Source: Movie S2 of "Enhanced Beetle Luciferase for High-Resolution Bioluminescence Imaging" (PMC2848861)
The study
The authors adapt a green-emitting click beetle luciferase, called ELuc, for expression in mammalian cells and test it as a bioluminescence imaging probe in cell lines, primary cells and tissue, alongside firefly luciferase.

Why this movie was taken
It tests the probe in tissue. A 250 µm coronal slice containing both suprachiasmatic nuclei (SCN, the central clock in the hypothalamus) came from a six-month-old transgenic mouse (line Bmal1-ELuc A4, heterozygous, C57BL/6J background). ELuc is under the promoter of the clock gene mBmal1, so brightness reports activity of that promoter. The slice was kept on a culture membrane at 37°C with 200 µM D-luciferin; no excitation light is used. Single greyscale panel, luminescence only, 4× objective (NA 0.5), no binning. Each frame is a 10 min exposure, taken every 15 min for about 120 h; the printed clock is in hours (0 to 119.75). No scale bar is printed in the frames shown.

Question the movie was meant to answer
Can ELuc light be followed in individual cells of a tissue slice at this exposure, and how does mBmal1 promoter activity behave over time in the cells of the SCN?

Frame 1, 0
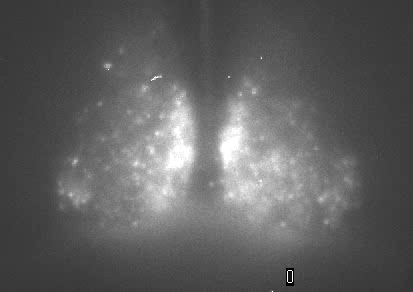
The two suprachiasmatic nuclei flank the dark third ventricle, above the probably cell-poor, dim optic chiasm. Each nucleus holds roughly ten thousand neurons, most able to keep time alone: CLOCK and BMAL1 switch on *Per* and *Cry*, whose proteins return to block them over about a day. In a linked loop, REV-ERB proteins repress and ROR proteins activate the *Bmal1* promoter, so *Bmal1* transcription runs roughly opposite to *Per*. VIP signalling from the ventral core and other cell-to-cell contacts normally hold these clocks together, with regional phase differences. Here the *Bmal1* promoter drives ELuc, which makes light from luciferin, ATP and oxygen; brightness therefore follows promoter activity, smoothed and delayed by enzyme production and turnover.

At the start, the promoter is active in both nuclei, unevenly. Cells beside the ventricle give the strongest signal, merged and partly saturated, while scattered spots of probable single-cell size stand out in the central and lateral parts, with a cluster at each outer edge, over a haze from deeper cells. The sharpest specks and short streak are probably cosmic-ray hits. One frame cannot tell whether the bright medial cells are at a different phase, express more reporter or are packed more densely; the coming cycles can test that.

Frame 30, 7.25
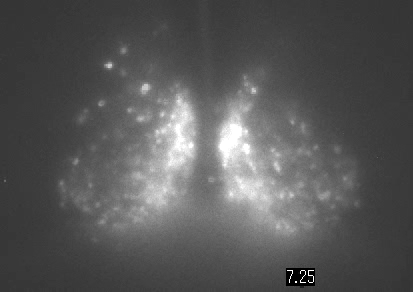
Many individual SCN cells raise their light over these seven hours, so ELuc is accumulating in them, probably because REV-ERB repression has eased and ROR activation dominates. Cells along the dorsolateral margin of one nucleus, several just lateral to the bright periventricular group in the other, spots along the ventral edges and one at the ventral midline all brighten, while one lateral cluster weakens. About 31 of 50 measurable spots outside the medial groups gain and 12 lose. The periventricular cells dip slightly for two to three hours and then brighten again, though one side's brightest patch still ends dimmer than it began.

The central haze fades in both nuclei, mostly within the first four hours, and dim tissue well outside the SCN fades with it. This shared early drop may be a start-up effect, such as luciferin entry or the slice settling and shifting focus, so it need not mean that the promoter has switched off there. Neighbours that change in opposite directions are harder to explain that way and could sit at different clock phases. The spots that persist are probably cells; the streak's disappearance supports a cosmic-ray hit. A full cycle is still needed to establish rhythmicity.

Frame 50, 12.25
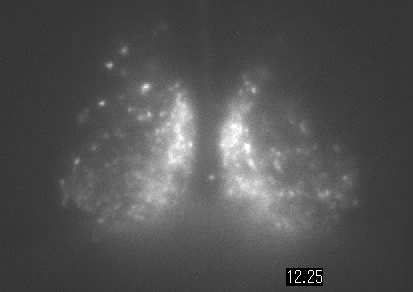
The *Bmal1* promoter is now heading into its low-activity phase in most of both nuclei, with REV-ERB repression the likely cause. The periventricular cells hold their light until about 9 to 10 h and then fall quickly, so that one nucleus's saturated medial patch shrinks to a fraction within two to three hours and its texture shows, while its partner weakens too. The central haze lingers on a shoulder to about the same time and then falls with them, so these regions probably share one timing. The medial cells still outshine the rest, so density or expression level probably also matters.

The fall is not uniform. The most dorsal bright cell loses about a third of its light, while most other dorsolateral cells hold or still gain, and the cells just beside one medial group brighten further. A small, probably single cell at the ventral midline between the nuclei, which rose in the first five hours, now roughly holds. Luciferin loss or declining slice health could contribute to the overall dimming, but neither readily explains cells that rise or hold. Recovery of the dimmed regions would distinguish a clock trough from run-down.

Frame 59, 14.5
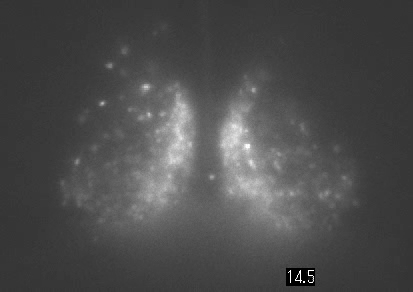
The *Bmal1* promoter's low phase deepens across the whole SCN. The last saturated patches beside the ventricle soften to a more even glow, and over these two hours the periventricular cells lose nearly a fifth of their light above background. The central and lateral parts of both nuclei fall by a similar fraction, so the decline is shared and no region is levelling off. Such a common fall fits clocks that are largely in phase, with REV-ERB repression probably returning and ELuc turnover smoothing the visible drop.

Several dorsolateral cells that rose by 7 h and held at 12 h now weaken, having risen and fallen within half a day. About half of the measurable outlying spots dim and very few gain. One probable single cell just lateral to a periventricular group is an exception, brightening while its neighbours fade; the ventral midline cell slips slightly. Such local differences argue against luciferin loss alone, but only a renewed rise can exclude gradual run-down as a contributor.

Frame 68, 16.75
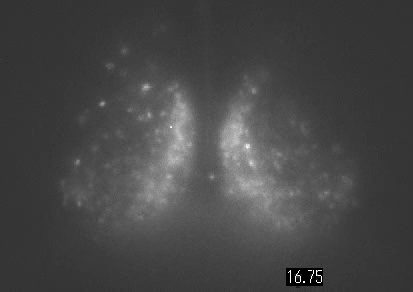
The *Bmal1* promoter's low phase continues to deepen, with no region yet turning upward. The periventricular cells in both nuclei lose about another fifth of their light above background in these two hours, and the central and lateral parts dim with them. Such a smooth fall fits ELuc being lost faster than a probably repressed promoter replaces it, so the light may keep declining for a while even after transcription begins to recover.

Dorsolateral cells are diverging: the two most dorsal bright ones fade clearly, while nearby cells dim less. Two probable cells just lateral to one periventricular group also persist, standing out as the glow around them falls. Neighbours sharing medium and oxygen yet fading at different rates suggests cell-specific promoter timing, although differences in reporter level or depth could contribute. Gradual run-down of the slice or luciferin could still add to the shared decline.

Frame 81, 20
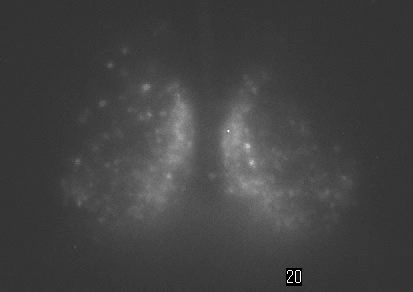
The *Bmal1* promoter remains in its low phase across most of both nuclei. The periventricular cells lose light fairly evenly over these three hours, as expected if residual ELuc is decaying with little replacement; their light above background has halved about every 8 h since 12 h. The most dorsal bright cell has halved about every 5 h since its peak, so usable ELuc probably lasts no longer than that and little should carry over from one day to the next. Most dorsolateral cells fade too, including two that stood out at 16.75 h, so they are following the rest into repression.

Single cells still depart from this trend. Of the pair just lateral to one periventricular group, the upper cell dims while the lower roughly holds, until they are nearly equal. In the opposite nucleus, a probable single cell in the ventromedial part becomes more distinct, though mainly because the glow around it falls; a real rise in its promoter activity is only possible. The ventral midline cell loses about half its light, as expected if it too has passed its peak. No region has clearly recovered, leaving run-down a possible contributor.

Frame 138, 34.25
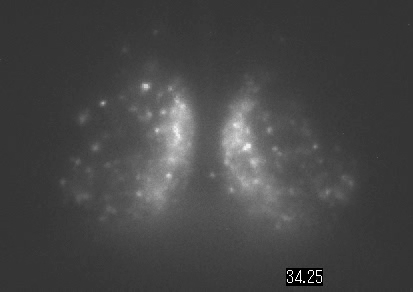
The *Bmal1* promoter is switching back on across both nuclei, so at least part of the long decline was a reversible clock trough rather than run-down. Periventricular light bottoms out at about 22 to 25 h, then climbs steadily, regaining somewhat less than half of what it had lost. REV-ERB has probably been cleared from the promoter, letting ROR drive new ELuc synthesis; transcription likely resumed before the light turned. The central and lateral parts turn up within an hour or two of the medial groups, though only slightly, and about 40 of 50 measurable outlying spots brighten.

Within this shared recovery, some cells keep individual schedules. The ventromedial cell I was unsure about at 20 h does rise: it brightens by about 25 h while its surroundings are near their minimum, peaks near 29 to 30 h, and fades by 34.25 h as the periventricular cells still gain, so its clock probably runs hours ahead. The most dorsal cell keeps fading, to background. Of the pair beside the other medial group, only the upper clearly intensifies. A second decline would strengthen the case for rhythmicity.

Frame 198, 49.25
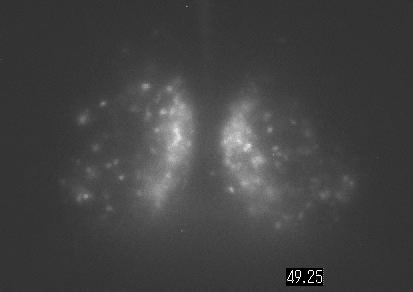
The *Bmal1* promoter has passed a second peak and a second decline in the periventricular cells, so they are probably oscillating on a roughly daily cycle. Their light peaks near 35 h, falls gradually to a shallow low near 45 to 46 h, some 22 h after the first, and by 49.25 h has regained over a third of that fall, so the next upswing has begun. REV-ERB repression probably returned before the light fell, as stored ELuc decays with a delay. The shallow dip could reflect slow turnover or cells in overlapping layers at different phases.

Most outlying cells that change join the decline: from 36 to 46 h about 27 of 53 measurable spots dim, including the brightest dorsolateral cell, and 14 brighten. Several lateral cells in one nucleus run the other way and remain bright at 49.25 h, and a cell at the ventromedial edge of the opposite nucleus gains near the end. Neighbours share luciferin and oxygen, so these changes are cell-specific. They could be later clock phases, but a slow rise in a cell's promoter level over more than a day would look the same here.

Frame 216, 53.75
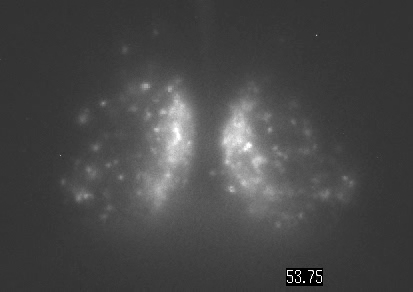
The *Bmal1* promoter is rising again in the periventricular cells of both nuclei, continuing the upswing seen by 49.25 h. Their light climbs steadily over these four and a half hours, strongest along the ventricular side. A second recovery after a trough some 22 h after the first makes a roughly daily rhythm much more likely than run-down. REV-ERB repression has probably eased, with new ELuc now accumulating faster than it is lost.

Most outlying cells that change join the rise: about 30 of 54 measurable spots brighten and only 5 dim. A probable single cell well dorsal to one nucleus emerges from near background by about 52 h and keeps brightening with the medial groups, and a few dorsolateral cells in the other nucleus become clearer. This suggests that much of the SCN is still timed together. At least one cell lateral to a medial group fades instead, perhaps because its clock runs ahead or because it is losing reporter. The ventromedial edge cell brightens strongly; its dip in single exposures is too brief for ELuc turnover and probably comes from the camera.

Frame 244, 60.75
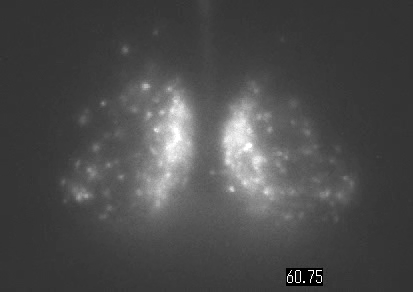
The *Bmal1* promoter's third high phase is building in the periventricular cells of both nuclei. Their light rises gradually over these seven hours, merging into a more even glow with a nearly saturated core, and levels off near 60 h without yet turning down. About a day after the previous high phase, this timing further supports a daily rhythm. ROR-driven transcription probably still outweighs REV-ERB repression, though accumulated ELuc could keep the light high after transcription begins to fall.

More than half of the measurable outlying spots brighten too, including the cell well dorsal to one nucleus, and a cell just lateral to one periventricular group intensifies early and stays bright. A few depart from this. In the opposite nucleus a ventral cell fades toward background, and a cell lateral to the medial group that was bright through the last low drops almost to nothing. The ventromedial edge cell flickers between exposures and sometimes looks ring-like, too fast for ELuc turnover, so a camera or processing effect contributes; averaged over hours, however, it stays bright.

The midline band dorsal to the nuclei begins to emerge from about 58 h, probably along the ventricular lining.

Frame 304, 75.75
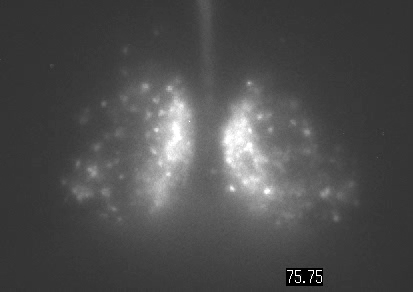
The *Bmal1* promoter has passed through a third low phase and is rising again in the periventricular cells of both nuclei. Their light slips gradually after about 61 h, bottoms out near 69 h, then climbs by 75.75 h. Troughs near 24, 45 and now 69 h strongly support a roughly daily rhythm. REV-ERB repression probably returned and eased again, with persisting ELuc keeping the dip shallow. Recovery is strongest in the medial cores; one nucleus's ventral medial tail only regains its 60.75 h level.

The cell well dorsal to one nucleus fades with the medial dip, so its earlier brightening was a reversible peak. In the opposite nucleus, a ventral cell beside the medial group brightens right through the trough. A far lateral cell that had been bright for days vanishes within about half an hour near 62 h, far faster than enzyme loss, so it has probably died or lost its ATP.

Meanwhile the midline band dorsal to the nuclei brightens while the nuclei dim, fastest near 64 h, and is nearly level from about 72 h. Light scattered from the SCN would have dimmed too, so ependymal cells lining the ventricle are probably activating the promoter.

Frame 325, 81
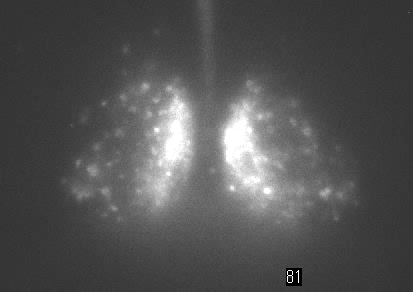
The *Bmal1* promoter's fourth high phase is building in the periventricular cells of both nuclei, roughly a day after the third. Their light climbs steadily over these five hours, and the medial cores merge into broad saturated patches; the ventral medial tail that lagged at 75.75 h also gains. So after more than three days in culture these cells still make abundant ELuc. ROR-driven transcription probably exceeds REV-ERB repression. ELuc left from earlier days should be nearly gone, given how fast cells faded on the first day, so the higher level more likely reflects a stronger promoter or more available luciferin. Saturation now hides when the brightest cells turn.

The haze lateral to the medial groups also rises, and about 27 of 60 measurable outlying spots gain while 6 weaken. In one nucleus, a cell just lateral to the medial group gains about a third. In the other, one just lateral to the medial group and a ventrolateral cell weaken, perhaps because their clocks run ahead; the cell at the dorsal tip only flickers from exposure to exposure, without a lasting loss. The midline band stays nearly level after its earlier rise, not following the nuclei.

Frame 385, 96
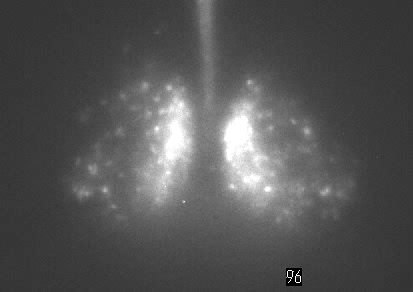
The *Bmal1* promoter has passed its fourth high phase in the periventricular cells and gone through another shallow low. Their light peaks near 84 to 85 h, then slips gradually to a minimum near 92 h, with a hint of recovery by 96 h, clearest in one medial core. This low comes about a day after the one near 69 h, as expected if REV-ERB repression returned on schedule. Saturation and persisting ELuc probably make the dip look smaller than the change in transcription.

Many outlying cells dim between 81 and 96 h, but single cells still differ: one just lateral to a medial group stays bright until about 91 h, then fades, while a dorsolateral cell in the opposite nucleus brightens by 96 h. A cell well dorsal to one nucleus sinks toward background.

The midline band surges again, more than doubling its contrast between about 82 and 95 h and reaching further ventrally as the nuclei peak and dim. Scattered SCN light cannot explain that. This burst follows the one near 64 h by about a day, so probable ependymal cells may be on a daily schedule hours behind the nuclei. In other hypothalamic slices the ependymal layer carries a PER2::LUC rhythm (PMC2745382).

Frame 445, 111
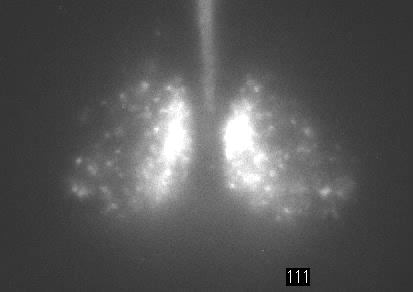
The *Bmal1* promoter has gone through its fifth high phase in the periventricular cells of both nuclei. Their light climbs gradually from the low near 92 h, the saturated medial cores widen, and the ventral medial parts fill in until about 105 to 108 h. By 111 h the cores have slightly receded, perhaps the start of another decline, though saturation blurs the turning point. This high phase comes about 22 h after the fourth, so the REV-ERB/ROR loop is probably still cycling in the fifth day of culture.

Individual cells are mixed, with about as many outlying spots fading as brightening. At one nucleus's dorsal tip, one cell fades while its immediate neighbour brightens slightly. In the opposite nucleus, a far lateral cell emerges from about 101 h and stays bright. A ventral cell beside a medial group dims as the group rises, but it has been fading since about 76 h, so a slow loss of promoter activity over days explains it better than a different daily phase.

The midline band is nearly level from about 98 to 103 h and then climbs again, still out of step with the nuclear rise, as expected if the probable ependymal signal is separate.

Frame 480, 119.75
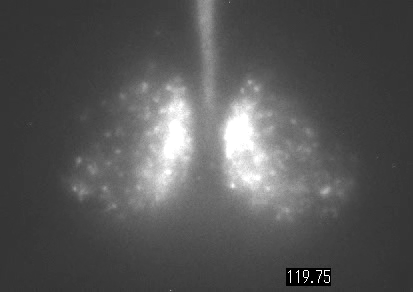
The *Bmal1* promoter has gone through another low phase in the periventricular cells of both nuclei, confirming that the slight recession at 111 h was the start of a decline. Their saturated cores narrow to a low near 116 h and then widen slightly, a first hint of recovery, while one nucleus's ventral medial part is still losing light. This low, about a day after the one near 92 h, fits REV-ERB repression returning on schedule. About half of the measurable outlying spots fade too and almost none gain; a small group at one nucleus's dorsal tip stays distinct as the haze falls.

The midline band brightens in a third burst, fastest near 112 h and slowing at the end, about a day after the one near 88 h. Each burst came as the nuclei passed their peak and dimmed, so the probable ependymal source seems to gain in daily steps of its own.

Over five days, ELuc lets probable single cells be followed outside the merged medial cores. The promoter cycles roughly daily in the medial groups, and most clearly rhythmic outlying cells peak within about three hours of them, on top of slow, cell-specific rises and falls.

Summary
SCN cells keep time through a feedback loop. CLOCK and BMAL1 drive genes whose products later block them, while REV-ERB represses and ROR activates the *Bmal1* promoter; in fibroblasts REV-ERBs are required for the *Bmal1* rhythm and RORs mainly set its amplitude (PMC2265523). ELuc light follows that promoter with a delay set by enzyme synthesis and loss.

The periventricular cells began bright, held until about 9 to 10 h, dimmed to a low near 24 h, and recovered. Further lows came near 45, 69, 92 and 116 h, with highs near 35, 60, 84 and 106 h. Repeated recovery rules out run-down as the main cause of dimming, and the roughly daily spacing fits REV-ERB repression returning and easing, though neither regulator was measured. The medial cores ended near saturation.

Most outlying cells with a clear daily rhythm followed the medial groups, but over slow, cell-specific rises and falls lasting days. From about 58 h, a midline band dorsal to the nuclei brightened in bursts about a day apart.

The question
The movie answers partly. ELuc light can be followed for hours to days in spots of probable single-cell size, clearly in the dorsolateral and lateral parts at 16.75, 49.25 and 81 h. In the medial cores, overlapping cells merge and saturate, as at 81 and 119.75 h, so single-cell tracking fails there. Bright spots also flicker between exposures, so single frames mislead. Without a cell marker, some spots could be several cells.

The *Bmal1* promoter cycles roughly daily in the medial groups, shown by the successive lows and recoveries. Of 31 clearly rhythmic spots away from them, 26 peaked within about three hours of the medial phase and the rest up to about six hours away. Some lateral cells bright at 49.25 h, near a medial low, were partly on a slow rise. Individual periods and true amplitudes need unsaturated data.

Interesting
1. Midline cells dorsal to the nuclei, faint at 0–49.25 h, brighten fastest near 64, 88 and 112 h and are nearly level between, each burst coming as the nuclei pass their peak and dim. The timing rules out scattered SCN light as the main source. Ependymal cells are likely; in other hypothalamic slices this layer carries a PER2::LUC rhythm (PMC2745382). I am confident of the bursts, less of the source, and three are too few to prove a clock. Vimentin staining, a longer recording and a constitutive-promoter ELuc slice would test this.

2. Medial lows become brighter in later cycles: the cores are far brighter at 119.75 h than at 16.75 h. Leftover ELuc is an unlikely cause, since the light of one cell halved about every 5 h and that of the medial groups about every 8 h on the first day. Mean promoter activity may rise, luciferin may enter better, or the slice may flatten. I am confident of the rise, not its cause. A constitutive control and a destabilised ELuc would separate these.

3. Rhythmic outlying cells stay largely in phase, yet their mean light drifts over days by more than their daily swing, and one far lateral cell vanishes within about half an hour near 62 h, probably by dying. Coupling therefore seems mostly intact, as in other wild-type slices (PMC6301697), while reporter level and survival vary from cell to cell. I am fairly sure of the shared phase, unsure what drives the drift. Single-cell period analysis, VIP or tetrodotoxin treatment and viability staining would help.

